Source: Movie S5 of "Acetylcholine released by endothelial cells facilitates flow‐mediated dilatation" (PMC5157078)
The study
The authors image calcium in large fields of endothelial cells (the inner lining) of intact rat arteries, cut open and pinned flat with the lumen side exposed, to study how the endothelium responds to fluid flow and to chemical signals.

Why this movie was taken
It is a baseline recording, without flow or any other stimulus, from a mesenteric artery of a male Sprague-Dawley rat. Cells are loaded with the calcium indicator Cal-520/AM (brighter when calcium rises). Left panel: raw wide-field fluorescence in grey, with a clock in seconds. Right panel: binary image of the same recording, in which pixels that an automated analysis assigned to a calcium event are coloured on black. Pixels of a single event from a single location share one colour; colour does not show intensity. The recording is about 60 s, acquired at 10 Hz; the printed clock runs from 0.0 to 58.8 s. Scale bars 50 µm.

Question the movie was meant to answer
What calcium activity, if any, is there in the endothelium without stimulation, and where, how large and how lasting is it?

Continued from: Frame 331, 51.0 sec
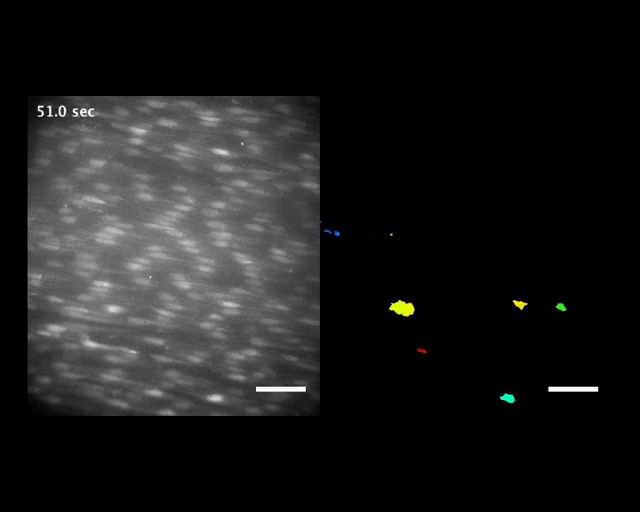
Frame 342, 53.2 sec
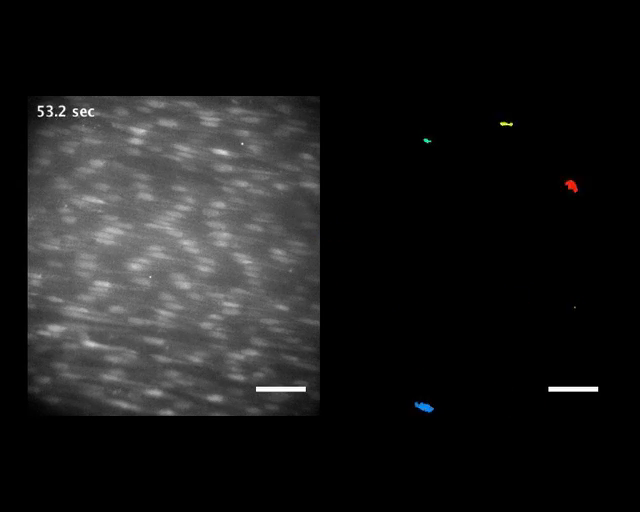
The resting endothelium clears one set of cells and starts four more rises at widely separated places. The small site I noted beside the slow lower cell proves to be the start of a larger rise: it grows from 10 to about 27 µm along the cell axis by 51.8 s. It extends partly toward the slow cell, about 40 µm away, but nothing bridges the gap. It stays about 27 µm long at 52.2 s, thins, then collapses to specks by 52.8 s. The Cal-520 signal does not drop so abruptly: it slides from about 1.4 to 1.15 times rest between 51.6 and 53 s. Pumps and reuptake are probably lowering calcium steadily along the whole cell, which slips below the detection threshold almost at once, with no retreating front.

The 25 µm cell dwindles to a speck by 52.8 s as its Cal-520 signal dims, while the slow cell lingers as specks until then.

Of the four rises, the lower-edge one reaches about 20 µm within a second, at the place that fired at 32 s and followed its neighbour at 41 s; this time it fires alone. Another is a weak repeat by the side-edge cell active at 37 s. An upper site stays near 12 µm for a second, then shrinks, probably local release without recruitment. The fourth remains small. Spacings of 80 µm or more between most of them favour independent triggers.

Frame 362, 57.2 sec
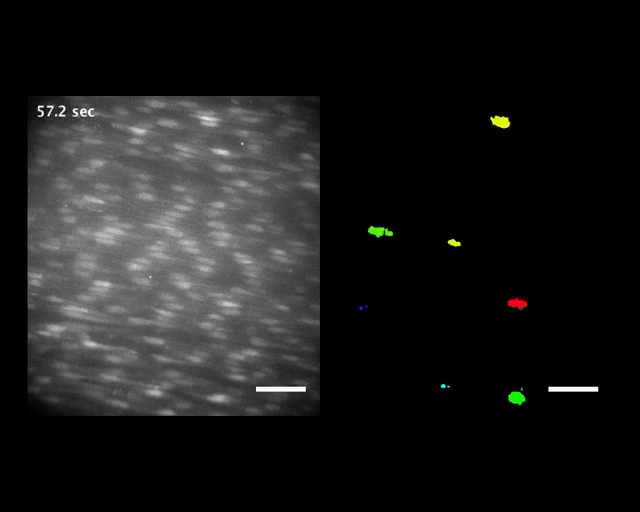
Endothelial calcium activity narrows to two places by 55.8 s, then returns at several scattered sites. A small upper site shows that local release need not fade: it stays near 12–18 µm from 53.2 to 55.2 s, just to one side of the core of the upper cell that has fired five times. Cal-520 there stays about a quarter above rest while the upper cell itself sits near rest. From about 55 s both brighten together, and the patch fills about 29 µm by 56.6 s. Prolonged release at one end of the cell, or in a neighbour, may have built up calcium or IP3 until the rest joined in, making this the upper cell's sixth response.

Another cell also starts slowly, with specks along its axis that merge into a 25 µm patch over about two seconds, supporting gradual recruitment, although a diffuse rise crossing threshold piecemeal fits too.

Elsewhere the cycle is quicker. The large rise of 52 s repeats in the same cell within three seconds, growing from a speck to about 28 µm by 54.6 s and clearing by 55.8 s, while the lower-edge event vanishes within 0.6 s. A lower cell collapses from about 20 µm to specks just as the lower-edge cell, roughly 65 µm away, reaches 17 µm and brightens; both have fired at least three times before. Nothing bridges them, so independent triggers remain likelier.

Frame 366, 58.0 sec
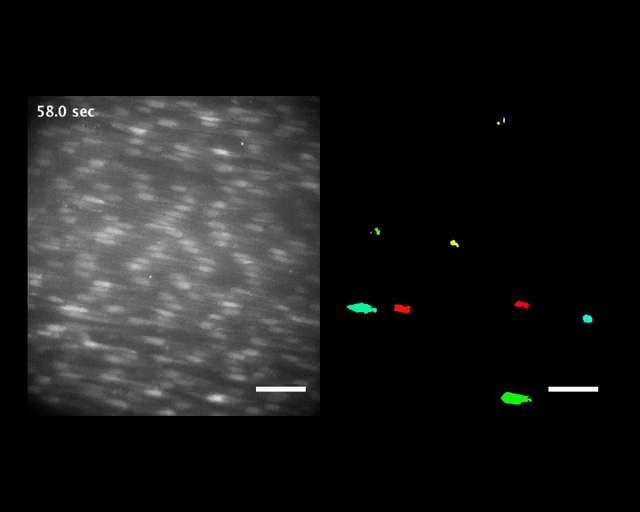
The resting endothelium switches its active cells again: two slow risers clear while two possible end-to-end neighbours fire within about 0.2 s of each other. The first of these shows specks at 57.2 s, then spreads along its axis to about 30 µm by 58.0 s as its Cal-520 signal brightens. The analysis starts a new event there at 57.6 s, but the same place and continuous growth suggest one rise that a weak local release set off. The second begins about 40 µm away along the cell axis at 57.4 s and reaches about 16 µm. A signal through gap junctions could explain the order in which they are scored, but Cal-520 barely rises in the 17 µm gap, the two signals climb together from about 57 s, and the second cell fired at 50–52 s without this partner, so coincidence is at least as likely.

The lower-edge cell extends from 17 to about 30 µm within 0.4 s and brightens, fitting regenerative release; this is its fourth firing, in the same place each time. Both slow risers fall to specks by 58.0 s, so gradual recruitment does not ensure a lasting rise. A site that stays under about 15 µm shrinks without recruiting its cell, and a small new one appears near the side edge.

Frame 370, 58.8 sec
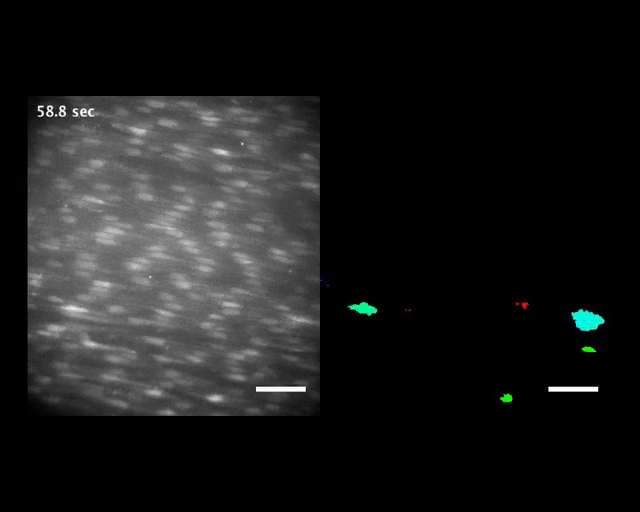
The recording ends with the resting endothelium still firing: one cell near the side edge switches on just as others shut down. Its site expands from about 9 to 31 µm within 0.4 s while its Cal-520 signal brightens, fitting regenerative release. It then widens across the cell axis to about 22 µm, as the signal at its flank climbs a little later than at its core, so it may include part of a neighbour. A second site starts about 30 µm to its side at 58.6 s and reaches 14 µm; a gap-junction signal could explain that order, but Cal-520 stays at rest in the space just before it.

Of the end-to-end pair, the first still spans about 29 µm while the second is down to specks, so any relayed signal did not sustain it. The lower cell's scored area shrinks from 30 to 13 µm, yet its raw signal stays well above rest. Both slow risers have cleared.

Over the minute, unstimulated activity consists mostly of rises confined to single cells or parts of them, lasting up to a few seconds, with no sheet-wide wave. It is not shared evenly: a minority of cells fire again and again in the same place, up to six times, while most of the sheet never fires.

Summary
The endothelium is a single sheet of cells in which a minority raise cytosolic calcium briefly, repeatedly and mostly on their own schedule. At 0.0 s one cell was already active. Activity then moved from place to place for the whole minute, with lulls near 7.4, 17.4, 25 and 44 s, about as uneven as randomly timed firing would be. Nearly ninety appreciable rises came from about fifty places, and about a third of those places fired more than once. One upper cell fired six times (about 11, 18, 37, 42, 49 and 56 s), a side-edge cell five times and a lower-edge cell four. Many rises began as specks, filled up to about 40 µm along the cell axis, then fragmented and cleared. Cal-520 usually rose to half-height near the middle of the patch 0.2–0.4 s before its ends, and rose faster (about a second) than it fell. This fits regenerative release followed by pumping and reuptake. No pathway was tested here, but in resting rat mesenteric endothelium such events persist without external calcium, are nearly abolished by IP3 receptor inhibitors, and often repeat at one location (PMC6341391). Some sites stayed under about 15 µm, as if release failed to recruit the rest of the cell. No wave crossed the sheet, and cells were still firing at 58.8 s. In endothelium generally, such rises can drive nitric oxide synthesis and potassium channel opening; neither was measured.

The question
Yes, the unstimulated endothelium is active. Rises occur at scattered sites, usually a few at a time (33.0, 49.6 and 58.8 s), covering at most about 1% of the sheet at once and about 15% over the minute. They are mostly confined to one cell or part of one. Scored patches range from specks to about 40 µm long. Most last one to three seconds, the longest about six, and the raw signal stays raised for seconds after the scored patch has gone. Larger rises lift Cal-520 to about 1.2–1.6 times its resting level. The movie answers clearly that activity exists and where, and roughly for extent and duration. It answers only partly for size: Cal-520 is not calibrated, thresholding sets scored area and lifetime, and cell borders are not marked. One artery cannot show how typical this is.

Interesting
First, the same cells fire again. The bright cores of repeats usually lie within about 3 µm of each other, and far more rises fall within 10 µm of another than random placement predicts (56 of 88, against about 23). I am confident of the recurrence, less so of its cause: these cells may make more IP3, have more sensitive receptors or refill stores faster. Weak repeats after short rests and strong ones after long rests in the upper cell (18 and 37 s) hint at store or receptor recovery, but its strong response at 49 s, soon after that at 42 s, does not fit simply. Longer recordings with store-refilling block or graded IP3 uncaging would help.

Second, onset speed varies. A lower cell at 47–49 s built over about two seconds in the raw signal as well, whereas the lower-edge cell at 49.0–49.6 s rose in under one. At 53–55 s a small site stayed active beside the upper cell before both flashed. IP3 level or store loading could set the threshold. I am fairly sure of the difference, unsure of the cause; faster imaging with IP3 uncaging would help.

Third, two broad events (20–21 and 40–42 s) resolve into two cores 9–12 µm apart, the second peaking about a second after the first, as if a neighbour followed. Gap-junction signalling is possible, but the second cell at 40–42 s also fired alone at 32 and 53 s. Across the minute, cells 10–45 µm apart fired within a second of each other no more often than chance predicts, so my confidence is low. A test needs connexin-specific block, because carbenoxolone and 18β-glycyrrhetinic acid suppress IP3-evoked release itself in this tissue (PMC9328419).

